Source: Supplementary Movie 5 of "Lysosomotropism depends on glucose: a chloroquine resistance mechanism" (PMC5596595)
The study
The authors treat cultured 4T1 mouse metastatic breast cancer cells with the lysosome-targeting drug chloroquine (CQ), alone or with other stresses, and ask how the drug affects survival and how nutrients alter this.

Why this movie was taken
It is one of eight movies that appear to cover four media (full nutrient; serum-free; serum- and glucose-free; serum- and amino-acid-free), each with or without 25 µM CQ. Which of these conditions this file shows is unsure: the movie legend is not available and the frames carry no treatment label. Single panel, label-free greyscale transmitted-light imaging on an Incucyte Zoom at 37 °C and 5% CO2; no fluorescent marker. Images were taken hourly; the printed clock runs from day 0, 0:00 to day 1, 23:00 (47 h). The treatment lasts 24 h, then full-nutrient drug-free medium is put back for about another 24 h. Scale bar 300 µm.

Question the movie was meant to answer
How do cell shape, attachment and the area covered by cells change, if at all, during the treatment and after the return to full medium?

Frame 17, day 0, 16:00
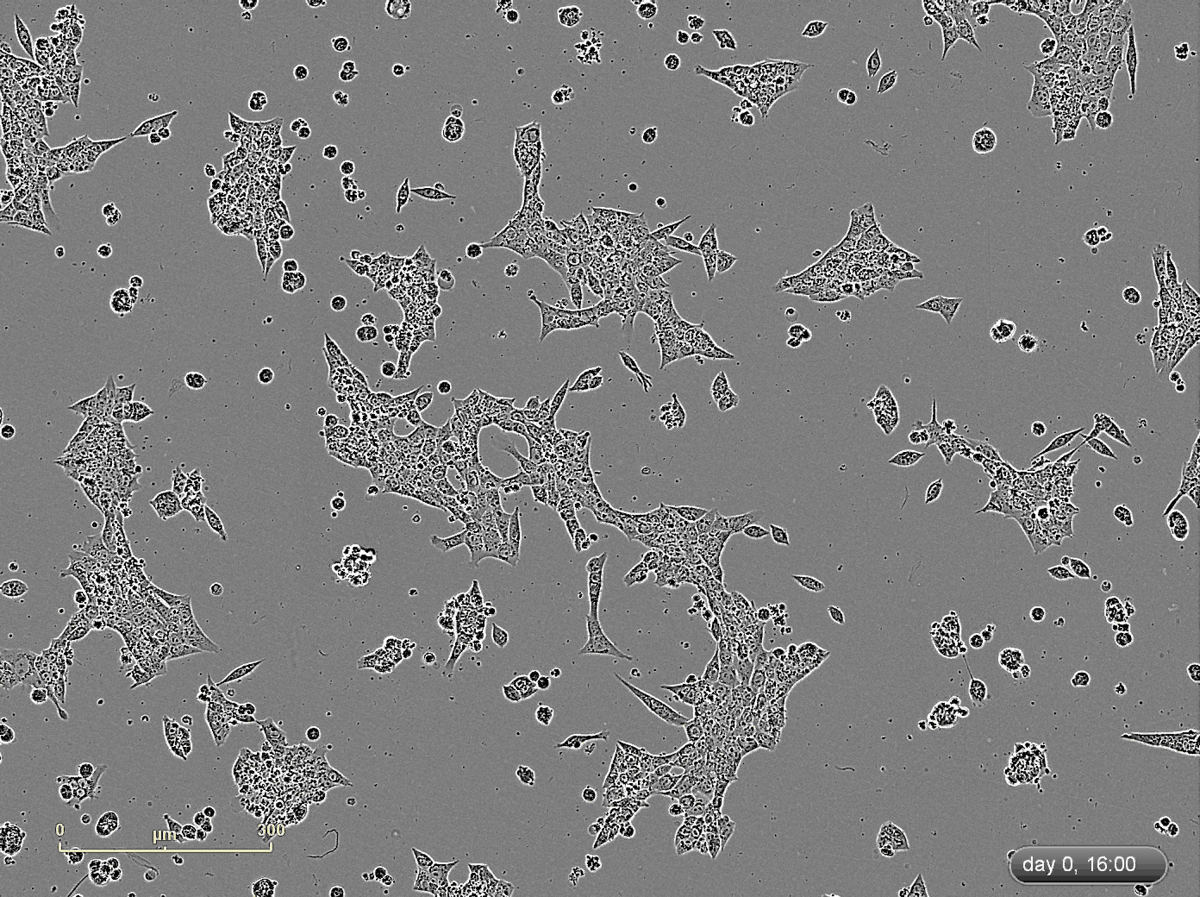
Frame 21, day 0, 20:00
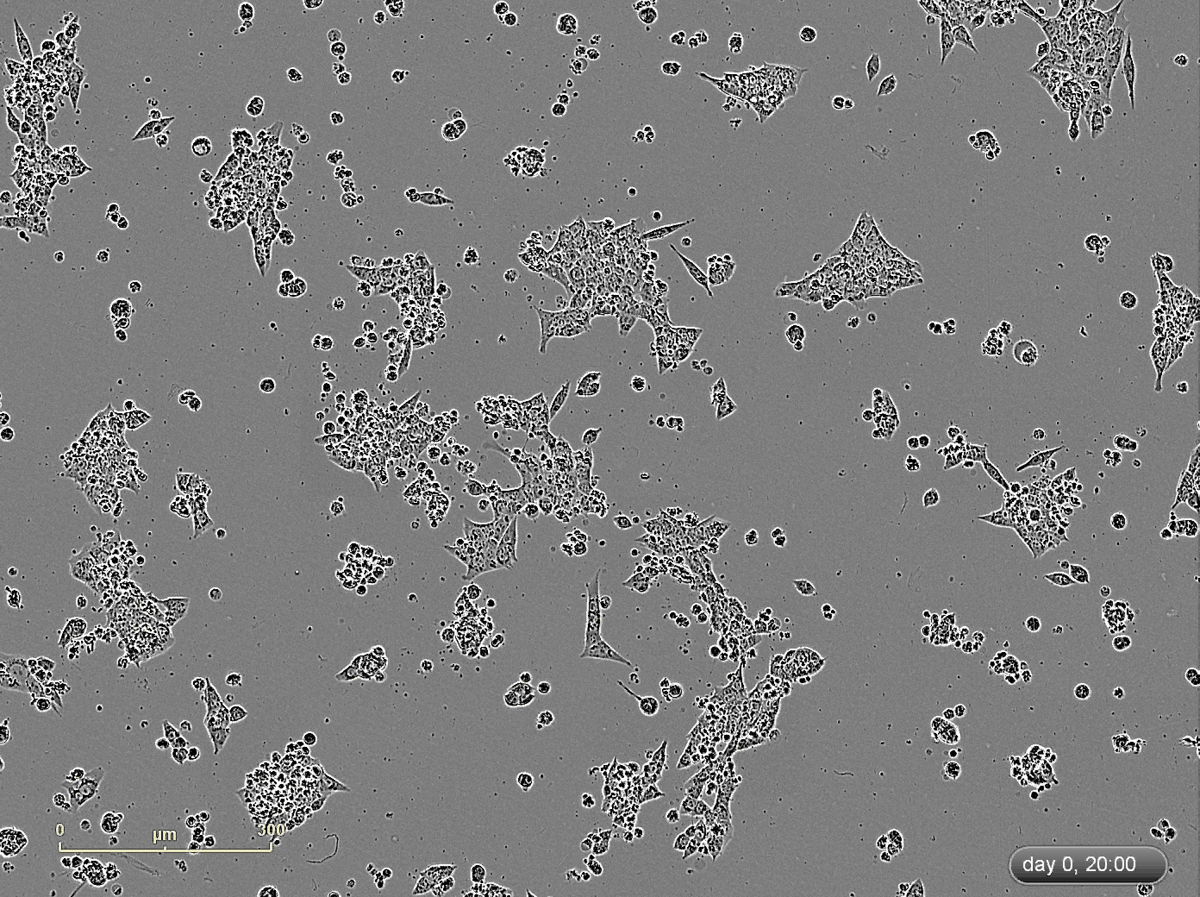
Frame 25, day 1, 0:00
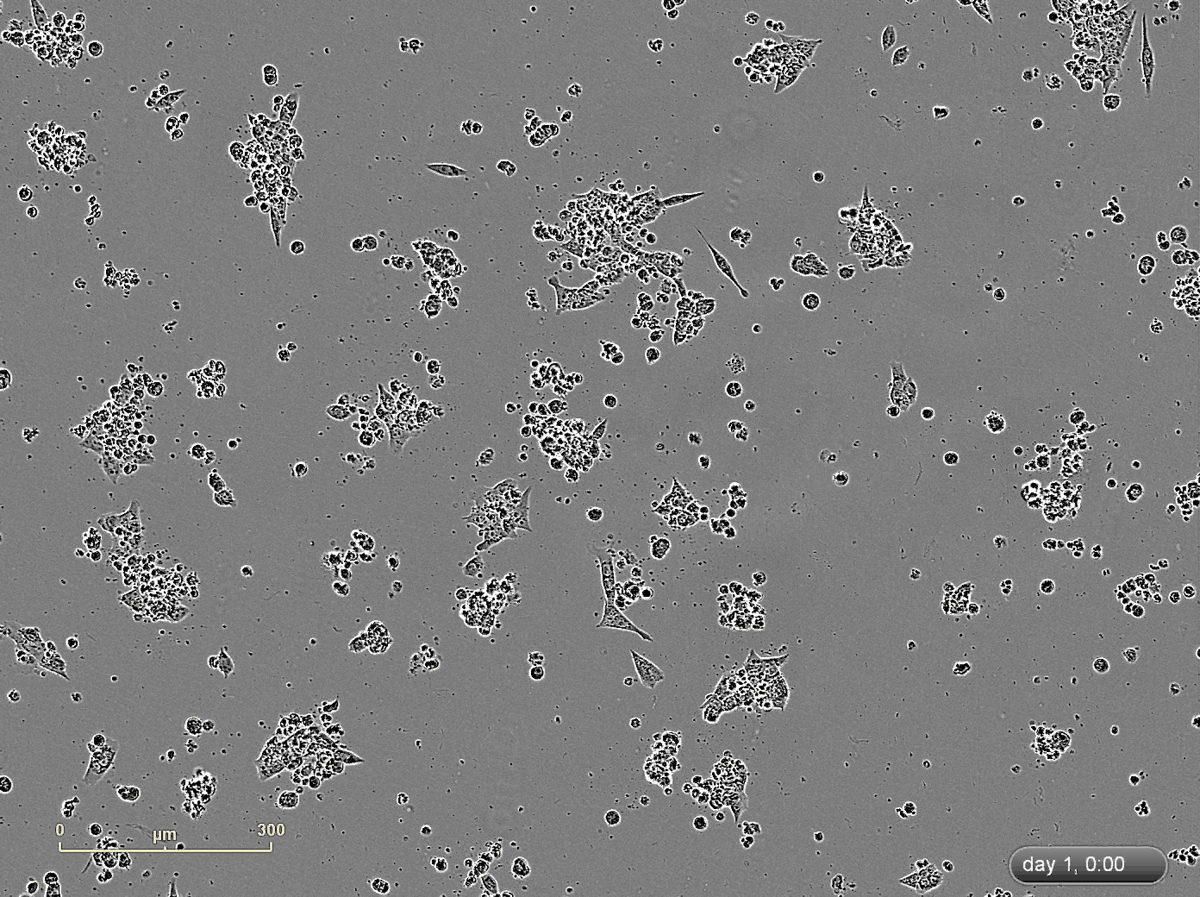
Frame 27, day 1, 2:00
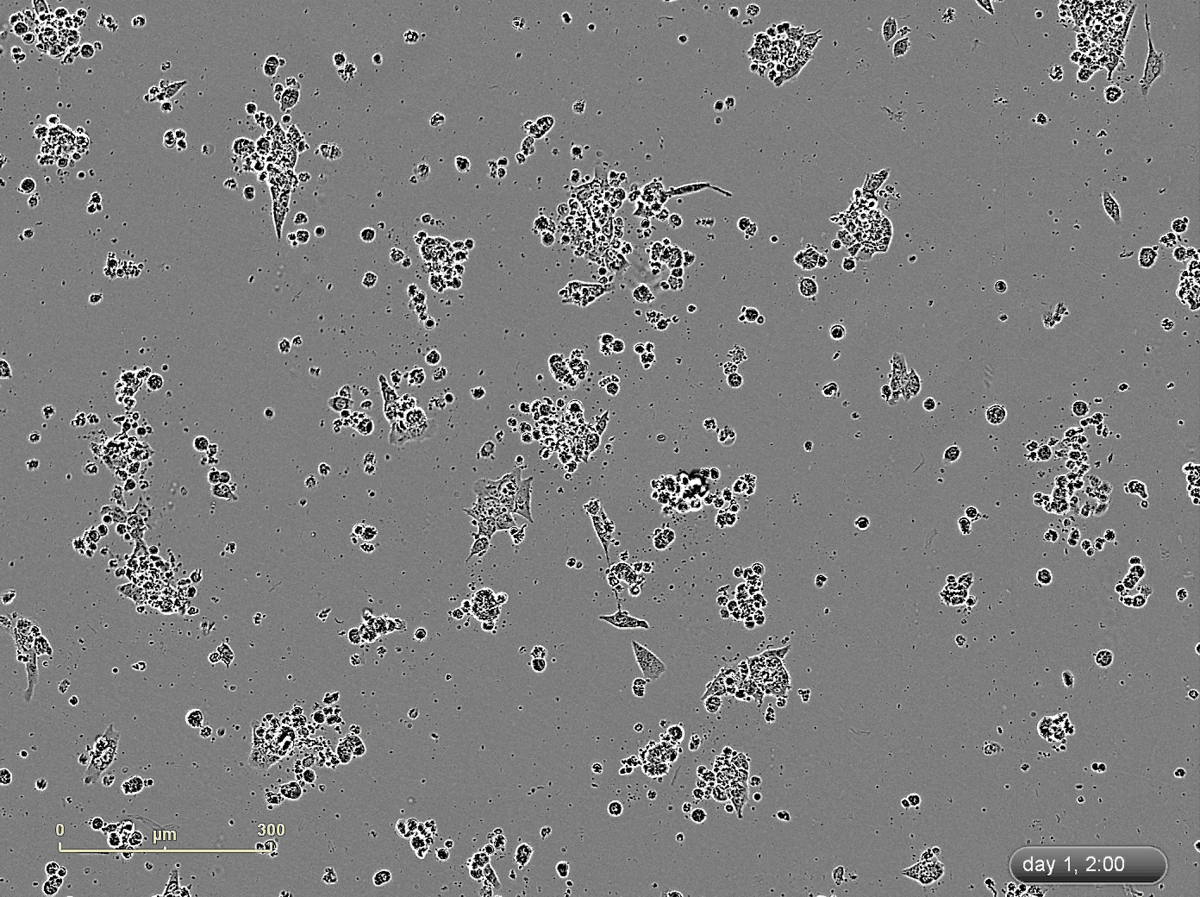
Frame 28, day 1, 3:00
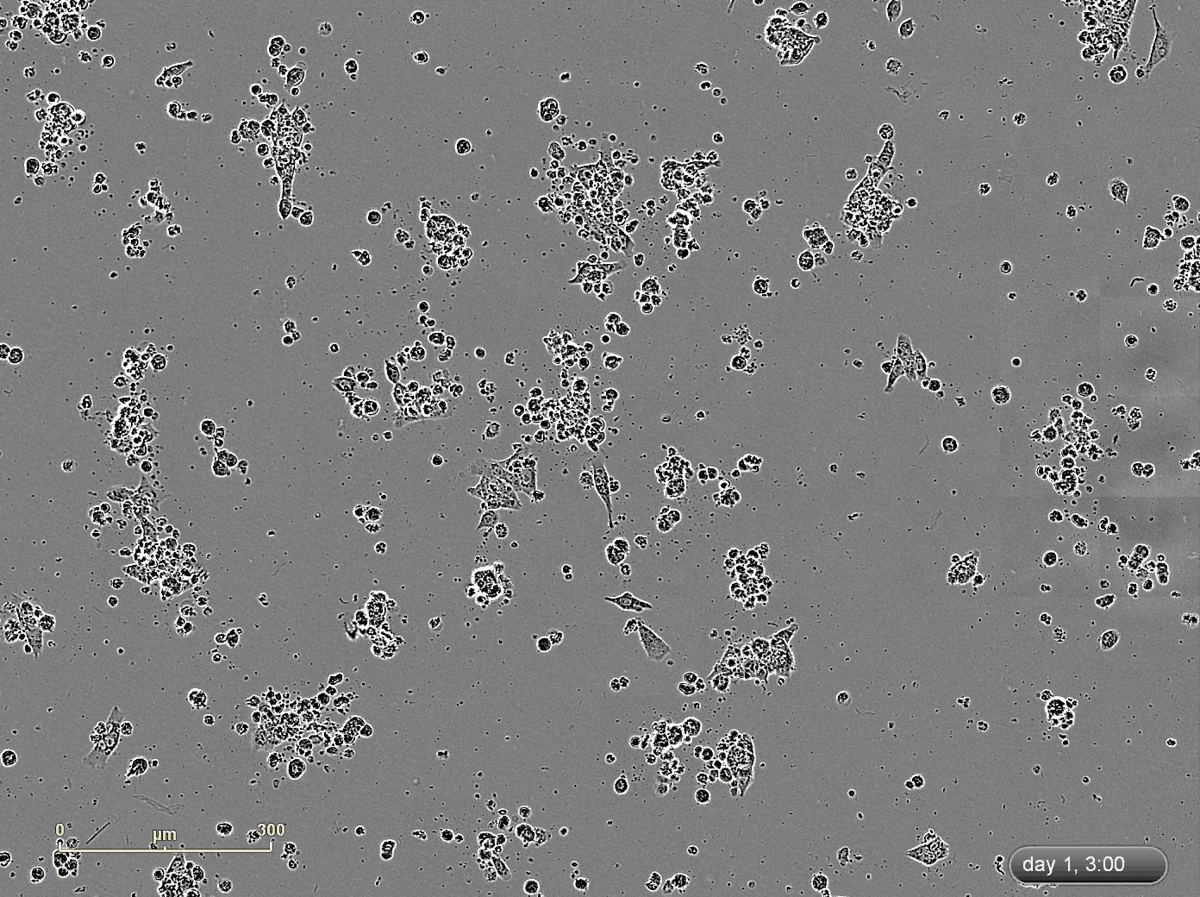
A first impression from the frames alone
The island that beaded last is the same island that rebuilds the best flat rim. Seen: the triangular island stays smooth until about day 0, 21:00, after most sheets have beaded, then shrinks to a beaded cluster by day 1, 0:00. Following its position through the field shifts, it is the clump that puts out angular cells from about 6:00 to 12:00 and becomes the broad-rimmed island that withstands plate movement at 18:00 to 23:00. The notes treat these mostly as separate stories. Inference: time of collapse may record how much damage a group has accumulated, so late collapse could predict recovery; tight packing or local density may set both. The slender cells below the centre are a counterexample, since they also resisted but were lost by 5:00 to 6:00, so cohesion might matter as well as timing.

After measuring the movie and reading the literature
One late-collapsing cell island recovers best, without a rule
In one field of mouse breast cancer cells that appear to be starved of serum with chloroquine, the patch that beaded least also rebuilt the most flat area after fresh medium (1 of 14 patches), but no significant link between late collapse and recovery was found across all 14.

First, what is missing: there is no second full-length field of this treatment, no viability or damage marker, and the relation the reader proposed was not significant in any setting tried. The treatment, serum-free medium with chloroquine, is inferred from the legend order and the matching zoom.

The observation holds for one island of 14. The triangular island can be followed from frame 12 to frame 48. It was the least beaded before refeeding (0.12; others 0.20-0.45) and regained the most flat area (5,386 px; next 2,497). It was first in both rankings in 27 of 27 measurement settings. Its area fell from about 11,000 px to 7,223 px at the lowest and rose to 11,900-13,100 px. It was not the last flat group: island S had more flat area at frame 24 (5,557 against 1,659 px) and stayed partly flat for about ten hours in fresh medium before rounding.

The general rule is not supported. Beading onset did not correlate with regained flat area (rho -0.14, p 0.64). Beaded fraction gave rho -0.01 to -0.49, p 0.07-0.98; without the triangle, -0.36 to 0.24, p at least 0.22. The sign with the triangle was always the predicted one, so a weak to moderate relation is not excluded. Late islands U and S ended with 0 and 37 px of flat area in the strict count; early-beading L ranked third with 1,366 px. An apparent early recoverer, P, was probably debris. Size, local coverage, area kept over the medium change, and flat area at washout did not predict recovery either. That last null, and S, go against my own first explanation, that this island simply had most flat cells left.

What is seen is that flat cells appear at the clump's own edge. That these are survivors, and why this island had them, is untested; minor immigration cannot be excluded at one frame per hour. I therefore treat the match as a coincidence of two rankings, noticed after the fact.

The paper reports rounding after 16 h and no recovery, with flat confluence and partial clonogenic survival; Supplementary Figures 1-4 do not show islands. Recovery after timely washout, and death timing linked to fate, are known in other systems. What remains new is one descriptive case.

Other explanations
1. Late collapse records less damage and predicts recovery (about 20%). For: the triangle; the uniformly negative sign; TR, also late, is second with 600-px patches (1,561 px). Against: no setting significant; U, also late, became a round clump (0 px at 600-px minimum); S stayed flat, then rounded (37 px); L beaded early (frame 23) yet ranks third (1,366 px); slender cells rounded by frames 29-31. P, which looked like an early beader that recovered in a check, has 0 px in the strict count, so it was probably debris and is dropped as a counterexample.
2. Local density, packing or size sets both (about 10%). Coverage at frame 16 against recovery rho 0.11, p 0.72; size rho 0.23, p 0.44. Window coverage is a crude stand-in for packing; cohesion was not measured.
3. Rim cells migrated in from other clumps (about 10% as main source). Single slender cells lie nearby in frames 30-35; hourly frames cannot exclude it. Several rim cells appear at the clump's own edge.
4. Handling during medium change (about 5% as the cause of the difference). Whole-field cover fell 26.4% to 20.2% in that hour, but the fraction of area kept (triangle 0.70, range 0.54-1.00) does not predict recovery (rho 0.11, p 0.70).

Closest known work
Nearest opened: PMC4461398 (passages), in which rate and timing of caspase-8 activation separates TRAIL-treated cells that live from those that die; same: timing linked to fate; differs: single cells, TRAIL, molecular reporter. PMC5655817 (passages): shrunken, blebbing cells regain shape after toxin washout; differs: apoptosis, not CQ. PMC10832163 (passages): a time window for rescue of retinal ganglion cells after ethanol removal; differs: neurons, marker-defined stages. PMC5596595 (source): same experiment, bulk only. Listings only, not opened: PMC6170572, PMC11555046. What is left as new: one descriptive case, one island of 4T1 cells re-spreading after apparent serum-free CQ; no general relation.

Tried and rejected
Rejected: first masks (no island crossed the beading threshold, flat mask labelled debris); component areas after frame 43; 'most flat cells left at washout' as the explanation; P as counterexample (debris). Tests needed and status: beading against regained area, run, not significant; size, density and handling, run, null; rim-cell origin, only by eye at hourly frames; flat area at day 1 18:00-23:00 for all islands, not run because clumps move between frames; replicate fields of the same treatment, not available; survival and lysosome damage, no marker. Island windows are fixed and 14 islands were chosen by hand, so neighbours and debris can enter. Movies 1 and 2 not opened.

